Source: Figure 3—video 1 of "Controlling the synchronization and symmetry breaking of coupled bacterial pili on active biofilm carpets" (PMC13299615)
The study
The authors film biofilms of the bacterium Pseudomonas nitroreducens on nematode growth medium agar plates. They study rhythmic, travelling activity on the biofilm surface, which they relate to type IV pili, and test ways of controlling it from outside.

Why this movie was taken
It belongs to experiments in which the moisture of the biofilm surface is manipulated, by adding a water droplet and by gently heating to remove excess water. The caption does not say when each treatment happens, and nothing in the first or last frame marks it; the movie may cover both or mainly one. It is a single grey-scale panel with no fluorescent marker. The imaging is sensitive to surface relief (probably oblique illumination), so bright and dark lines report slopes on the surface, not a stain. Images were generally taken every 10 s; the movie's own timing is not given, and many frames are duplicates. No clock or scale bar is visible. The related figure gives an image size of 1 mm × 1 mm, but this frame is not square, so scale is uncertain.

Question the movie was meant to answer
Does changing surface moisture alter the pattern of activity on the biofilm surface, and if so how and where?

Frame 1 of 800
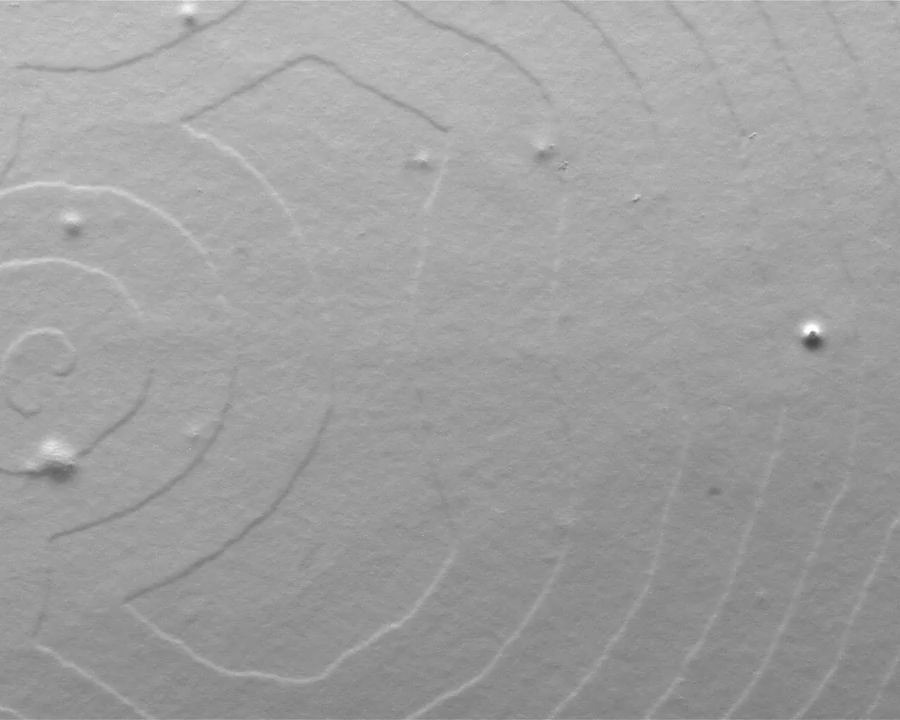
The system is a biofilm of *Pseudomonas nitroreducens*, a dense layer of cells and secreted matrix on moist agar. The study relates its surface activity to type IV pili, filaments that bacteria extend, attach and retract to pull on neighbours or substrate. Probably, neighbouring cells trigger one another's pulling, so that a local deformation travels as a wave through nearly stationary cells, followed by a recovery period. Surface water could alter this by changing adhesion, capillary forces or friction; the experiment tests this by adding a droplet and removing moisture with gentle heat.

The biofilm already appears organised into waves, with thin, continuous relief fronts nested at fairly regular spacing. Near the left edge, a C-shaped front has two curled free ends, suggesting a pair of counter-rotating spiral tips that acts as a pacemaker. The surrounding arcs slope oppositely to the outer arcs, and the two sets meet at sharp corners around a crescent. This fits outward waves colliding with waves from elsewhere and cancelling, as in other excitable media, but one frame cannot show direction or rhythm. The small mounds, perhaps aggregates, do not obviously break the fronts. No droplet edge or dried zone is evident, so I take this as a provisional baseline.

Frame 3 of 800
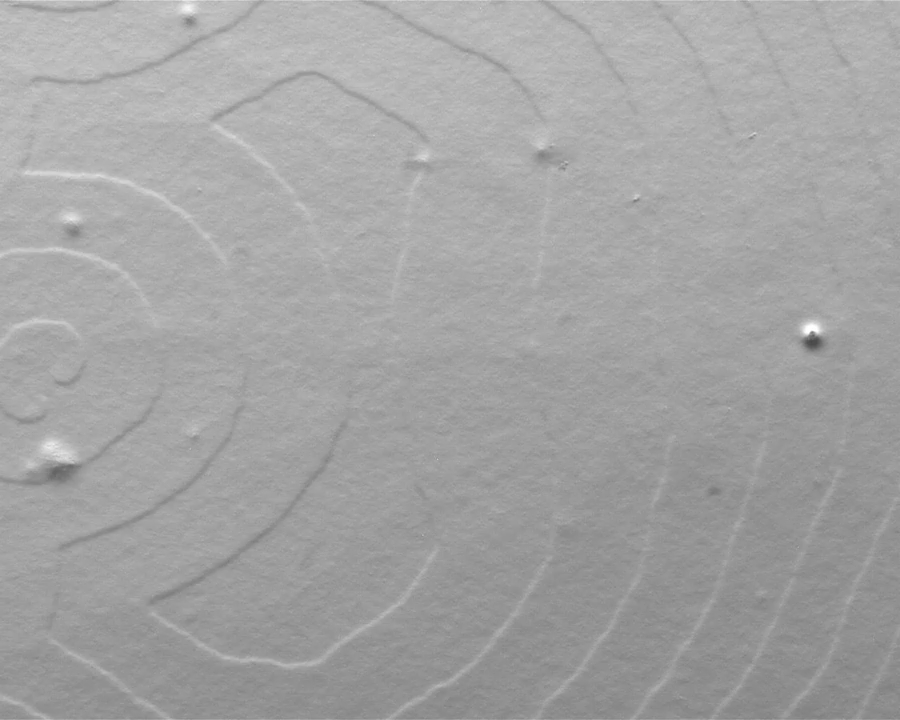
The biofilm carries two opposing sets of waves that cancel where they meet. Fronts around the C-shaped source spread outward, while the surrounding fronts, apparently from sources beyond the field, move inward toward it. The crescent between them is shrinking. Its two sharp corners advance along the collision boundary as the fronts erase each other and none emerges on the far side. Cancelling shows that cells that have just been active cannot be driven again at once. It does not show whether they fire only when a neighbour triggers them (an excitable sheet) or cycle on their own and adjust to their neighbours (coupled oscillators), since waves cancel in both.

The mounds stay in place as fronts move past or reach them, so the wave travels without carrying the surface along; cells probably pull, perhaps through type IV pili, and then relax nearly in place. The C enlarges as its two free ends curl inward toward each other, strengthening the case for a counter-rotating pair, although a full turn has not yet been seen. Spacing changes little and the fronts remain continuous, so there is no sign yet of a moisture response.

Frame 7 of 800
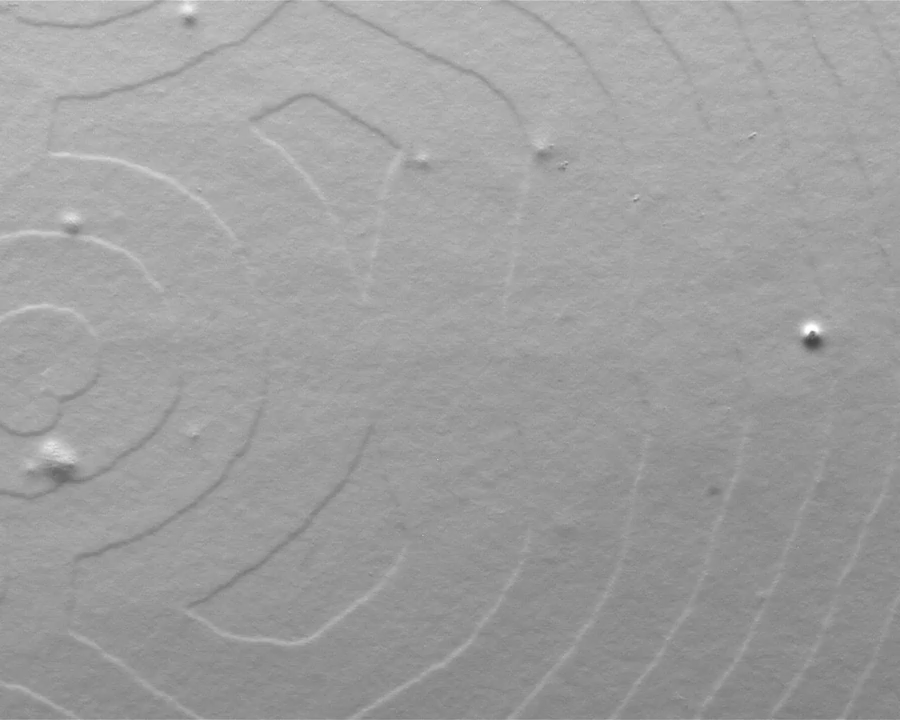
The pacemaker's two tips have now met, which shows how a counter-rotating pair sends out closed waves. The free ends of the C join at an inward notch, completing its visible outer contour, while a short, faint front remains just inside. In excitable media, such a remnant seeds the next C because cells behind the joined tips have recovered; whether it regrows here is still to be seen.

Farther out, the opposing fronts have met on the upper flank of the crescent, closing a V, while the lower flank remains open. The shrinking crescent is probably being pinched into two islands of not-yet-activated biofilm, though relief contrast is poor between them. Behind it, the next inward and outward fronts are linked by short segments that shorten as they move in from the side, so the next crescent is taking shape. Fronts pass or reach mounds without breaking, and neither their spacing nor their pace suggests a moisture response yet.

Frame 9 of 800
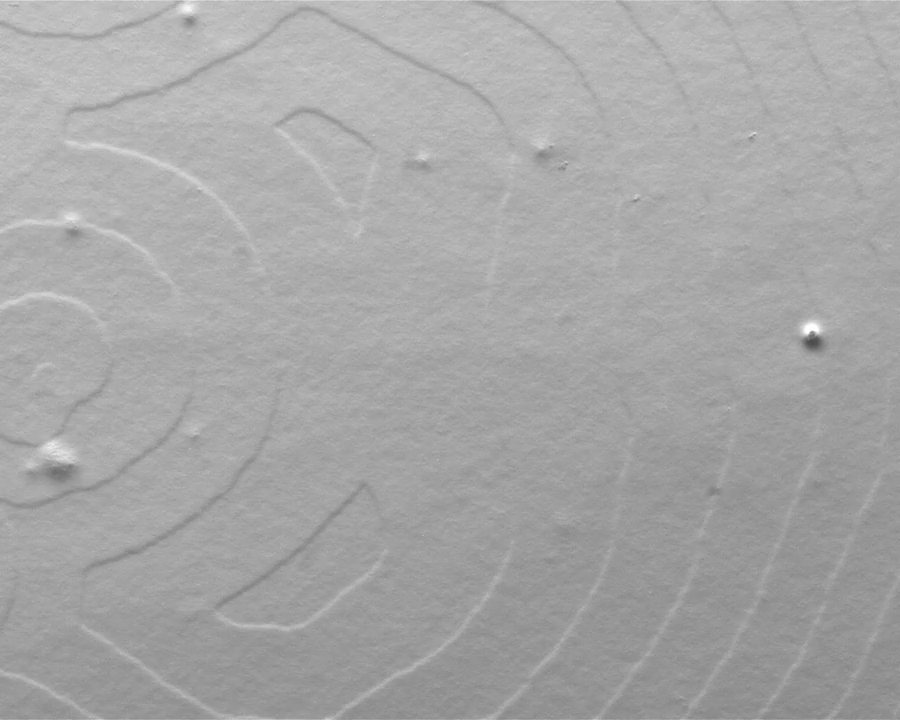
The opposing waves have now split the crescent into two islands of biofilm not yet swept by either wave, confirming the pinching suspected earlier. The lower island has gained a sharp corner at its formerly open end, while the upper one has shrunk to a small triangle. Their pointed ends retreat several times farther than the smooth fronts advance. This need not mean that cells there respond faster: where two fronts meet at a narrow angle, their meeting point naturally outruns either one.

At the pacemaker, the joined wave has separated from the remnant inside it. Its notch has moved rapidly outward to the large mound and is opening out, as expected when the joined fronts fill the gap between them. The remnant persists as a small arc, probably because cells behind the wave have recovered enough to be activated again, but it has not yet grown into a new C. The mounds remain in place, and front spacing still shows no clear moisture response.

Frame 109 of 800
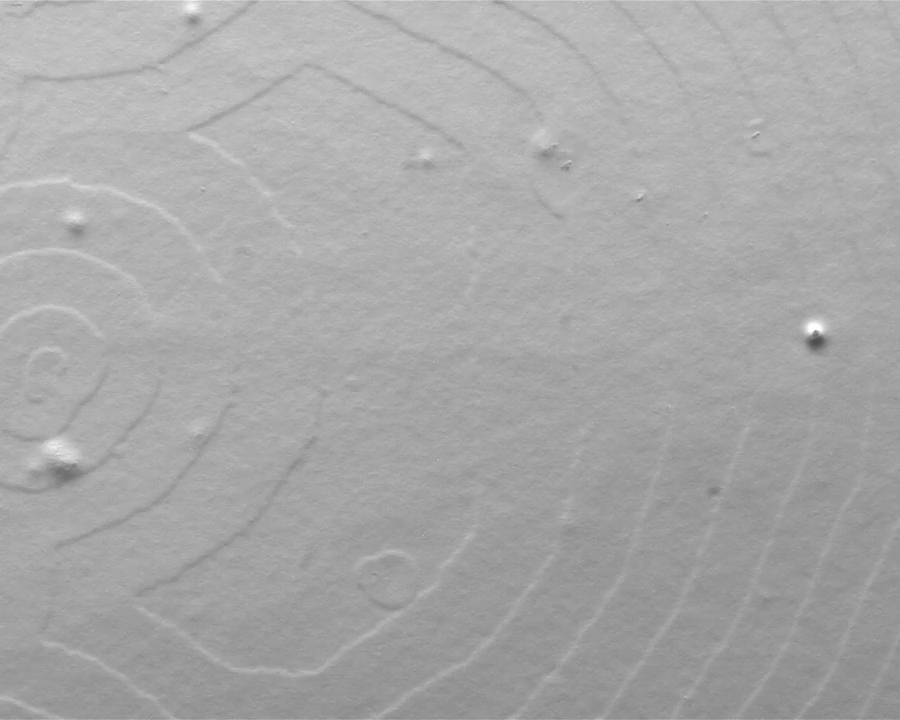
The whole biofilm is firing faster, and new centres of curved waves begin. Fronts first followed one another about every 14 frames; now they come about every 8. The interval shortens together around the original pacemaker and among the distant fronts, while the fronts travel no more slowly. The innermost gaps have therefore narrowed by about a third because cells fire more often, not because conduction slows. A change shared by the whole field points to a common condition, such as surface moisture or temperature, although no treatment is visible.

The original pair keeps renewing itself: the remnant grew into a new C, sent its wave outward and left another small C behind.

In the lower biofilm, an inward front breaks near frame 51 and its pieces become offset. By frame 73 a small ring appears at that spot, just ahead of the next front, merges with it, and then re-forms cycle after cycle. In excitable media, free ends left by a break curl into recovered cells; a patch that simply fires early would look similar. Small rings also start beside the paired upper mounds and at the upper right, so the lower site is not a lone accident.

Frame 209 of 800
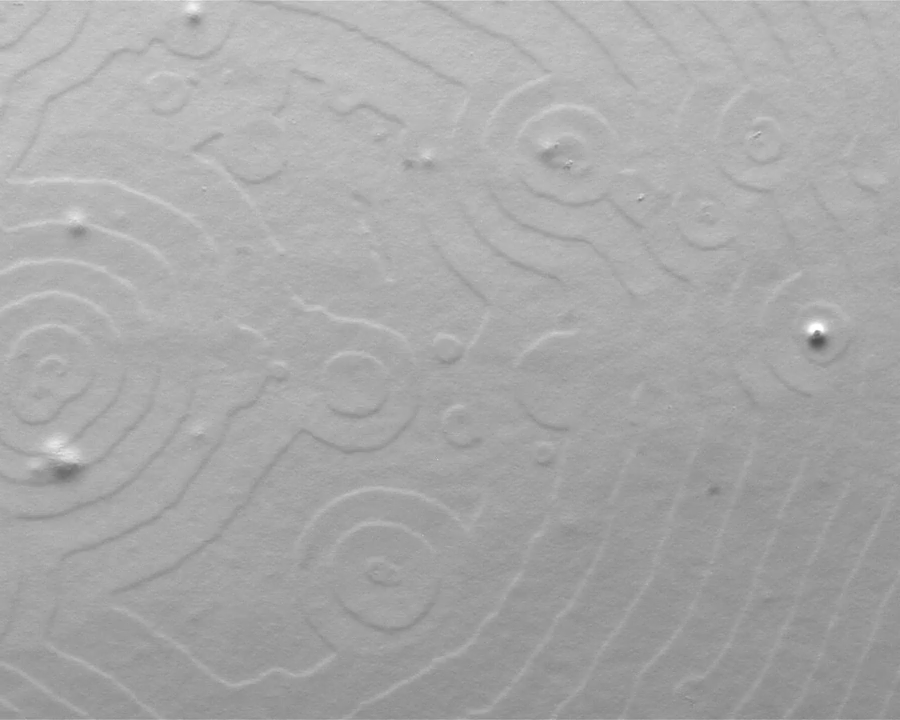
The biofilm now has many small centres starting waves, where one pacemaker pair and distant sources once set the rhythm. The interval between waves has fallen further, from about 8 to 6 frames, nearly equally across the field. The centre in the lower biofilm has released successive rings and keeps a small looped core, so it sustains itself; another in open biofilm does the same. Rings also form around several mounds, perhaps because water film or adhesion differs there, but other mounds stay silent and many rings start away from any mound.

These rings appear apart from visible fronts, so spontaneous firing now competes with wave break as an explanation, although faint breaks could be missed. Fronts become scalloped as they cancel against small rings.

Around the original pacemaker, gaps have narrowed by roughly another third. Distant fronts crowd less although their cells fire just as often, so spacing alone understates how general the speeding-up is. A field-wide rise in firing rate, with fronts around the original pacemaker running at nearly their old speed, fits cells that recover or build up to the next pull sooner. Altered moisture could cause this, and so could warming, but the movie cannot tell which.

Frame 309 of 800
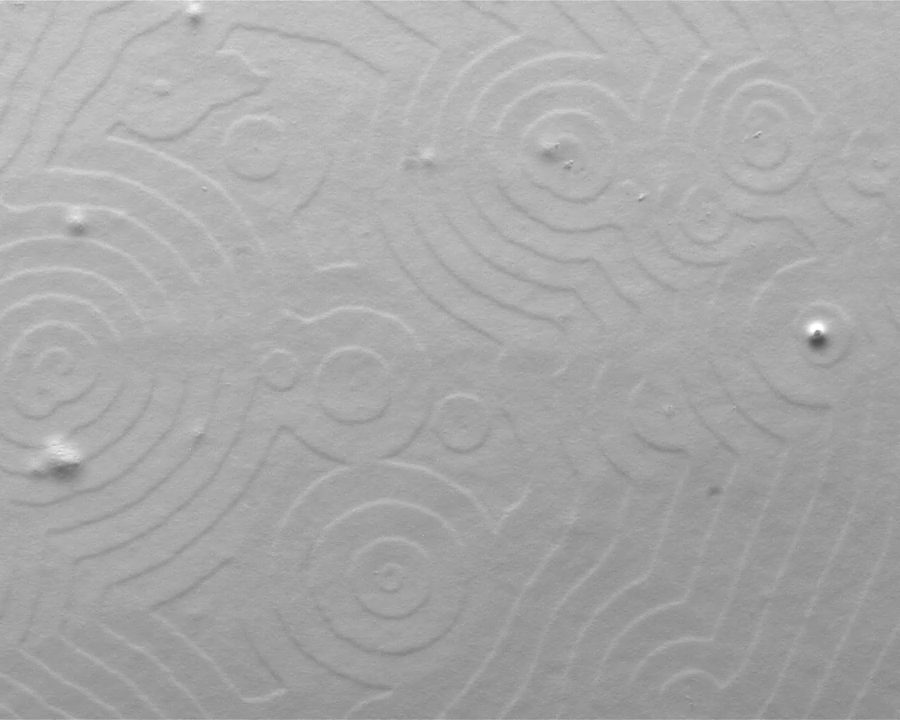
The biofilm's pacemakers are now competing for territory, and the fastest repeaters are winning. The centres at the upper mounds and upper right fire about every 5.0 to 5.2 frames, against about 5.4 around the original pacemaker, and arcs from the paired mounds reach farther toward the middle. The lower centre also surrounds itself with more rings, and its collision corners with outside waves have shifted away from it. In both excitable and oscillating media, the faster source pushes such boundaries outward, because each of its waves meets the rival's a little farther away; among coupled oscillators the highest frequency is expected to win in the end (PMC7314552).

Several small rings in the middle have not lasted as centres, so the many centres included some brief or irregular firing. A new centre does persist among the distant fronts at lower right, where a front was slightly disturbed before; local wave break or spontaneous firing could explain it.

The general speeding-up continues but is slower, from about 6.0 to 5.4 frames per wave. Around the original pacemaker, inner gaps narrow only slightly and outer gaps more. Waves entering from the lower left also crowd. This keeps a widespread change of conditions plausible, but shows no droplet or drying boundary.

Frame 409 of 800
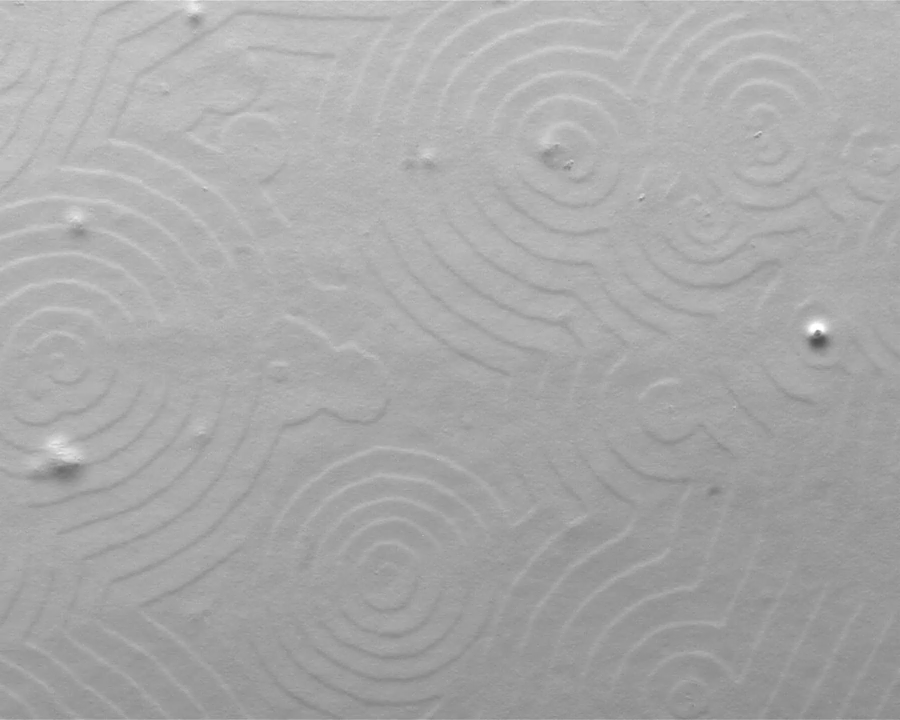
The strongest pacemakers are taking over the biofilm, while slower ones lose ground. The lower centre's rings now lie more than a third closer together, yet its cells fire only about 15% more often, every 4.7 frames instead of 5.4. The crowded fronts also travel more slowly, so a small lead in tempo becomes a large change in spacing. This fits cells driven close to their recovery limit, or coupled oscillators whose spacing is set by how far the core outpaces its surroundings. The original pacemaker speeds up less, to about 5.0 frames, and its rings tighten only slightly.

The small centres in the middle pay for this. They still fired for part of the interval, but now a shrunken, lobed wave remains, with only a tiny ring inside, and the centre beside it has almost fallen silent. The lower-right centre now makes complete rings, and its arcs displace the straight distant fronts. Near the upper mounds, a small centre sends more waves toward the bright isolated mound, whose own rings have receded, so a mound does not guarantee dominance.

Unequal speeding-up probably reflects local differences in tempo on top of the field-wide change. No treatment boundary is visible.

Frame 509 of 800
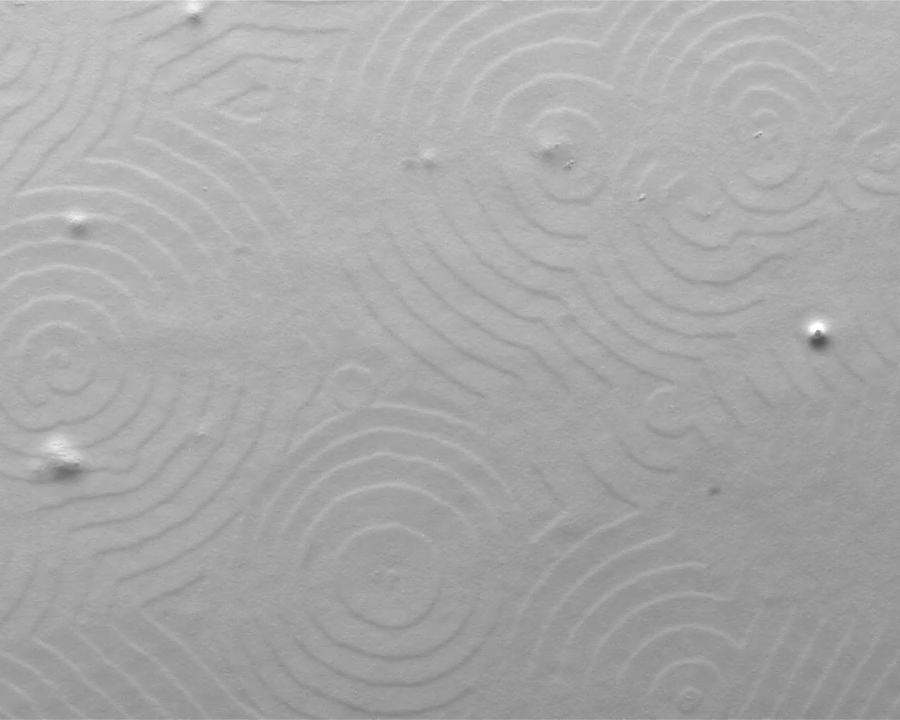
The lower centre has slowed slightly at its core, although its outer waves still gain ground. Its innermost gaps have nearly doubled, but the interval between its waves has lengthened only from about 4.7 to 5.1 frames; these widely spaced fronts also travel faster. The gaps widen from the outside inward because the crowded outer rings were launched earlier, while the core was faster. Loops and small fragments alternate at the core within each cycle, so the fragments inside the large ring do not mean that the source has broken up. Its rotating tips may trace a longer path, or cells there may need longer to recover. The core at the paired mounds also shows wider inner gaps and a marginally longer interval.

The original pacemaker and the upper-right centre keep their spacing and tempo. Most of the field has stopped speeding up, at about 4.8 frames per wave, so any field-wide drive has levelled off and the remaining changes are local.

Meanwhile, incoming waves erase the lobed wave in the middle, where a new small centre fires repeatedly just above the lower centre's territory. The bright mound no longer shows rings of its own. No treatment boundary is visible.

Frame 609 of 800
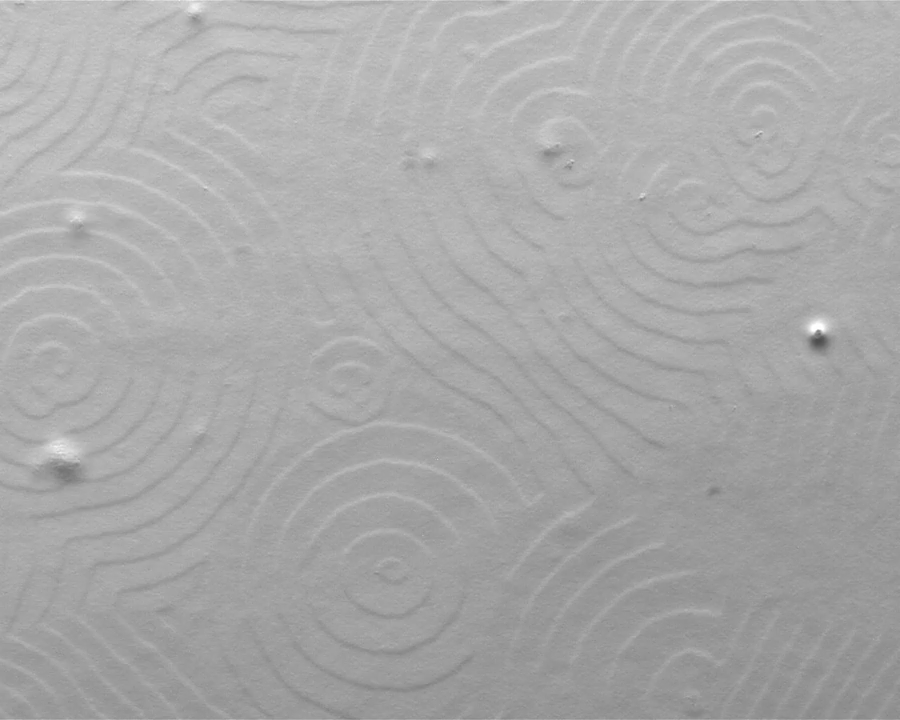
The lower centre holds its slightly slower rhythm of about 5.1 frames, and its territory is now shrinking. Its core forms a small loop and releases closed rings, evenly spaced and a little closer than at their widest. A rearranged pair of tips or a longer recovery at the core could explain the slower tempo.

The lost ground appears only now because a boundary responds once the widely spaced waves reach it. The small centre above fires faster, about every 4.7 frames; it has built nested rings and pushes the lower centre's front back. Fronts from the upper right sweep farther into the middle and erase the small ring centre there, joining into long, smoother arcs. They also gain on the slowed paired mounds.

The original pacemaker keeps its spacing closely, but its interval lengthens by a few percent, as do those of the upper-right centre and, more clearly, the lower-right centre. The general speeding-up has thus turned into a slight slowing over much of the field, although the waves entering at the lower-right edge keep their faster beat. Uneven drying, wetting or cooling could do this, with no visible treatment boundary.

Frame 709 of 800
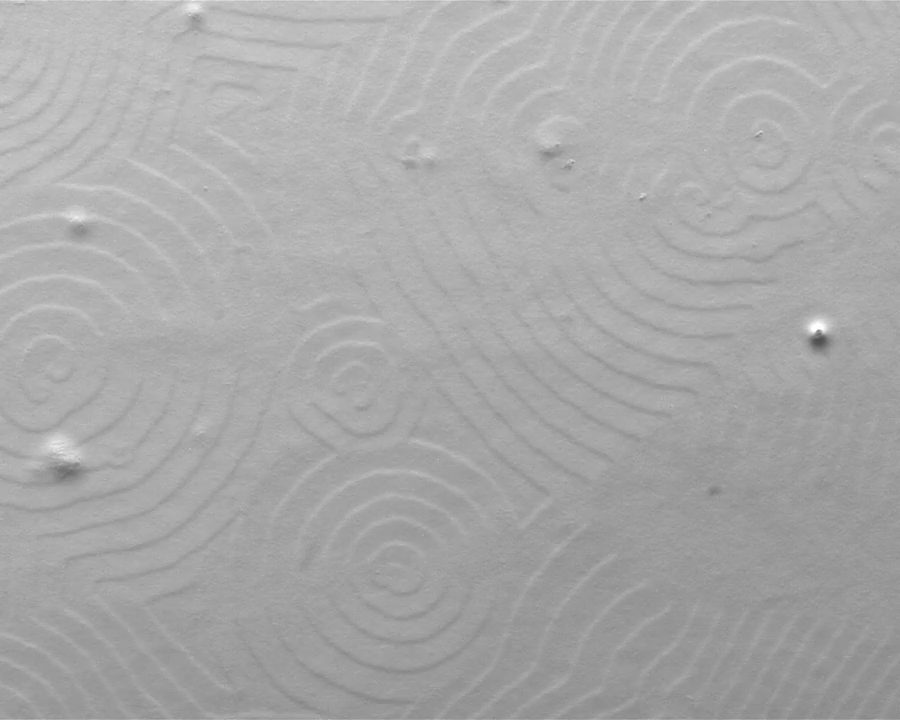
The biofilm's pacemakers keep changing rank through small local changes in tempo. The lower centre speeds up again, from about 5.1 to 4.8 frames per wave, and this modest change narrows the gaps around its looped core by about a third, since its crowded fronts also slow down. A tighter path of its rotating tips, or faster recovery of cells at the core, could explain this.

The upper-right centre does the opposite: its interval lengthens slightly and the gaps above its core widen by half or more, although the smaller centre beside it still sends closely spaced fronts toward the middle. The lower-right centre stops emitting arcs as the faster, closely spaced fronts from beyond it advance over its site and join its last waves into wavy fronts. This fits a faster source resetting or extinguishing a slower one.

The small centre above the lower one gains more rings and still pushes their shared boundary downward. The original pacemaker's spacing looks almost steady, but its interval creeps up to about 5.2 frames. The lower centre therefore runs against a weak slowing elsewhere, which suggests local causes on top of any shared condition; patchy surface water remains possible, but no treatment boundary is visible.

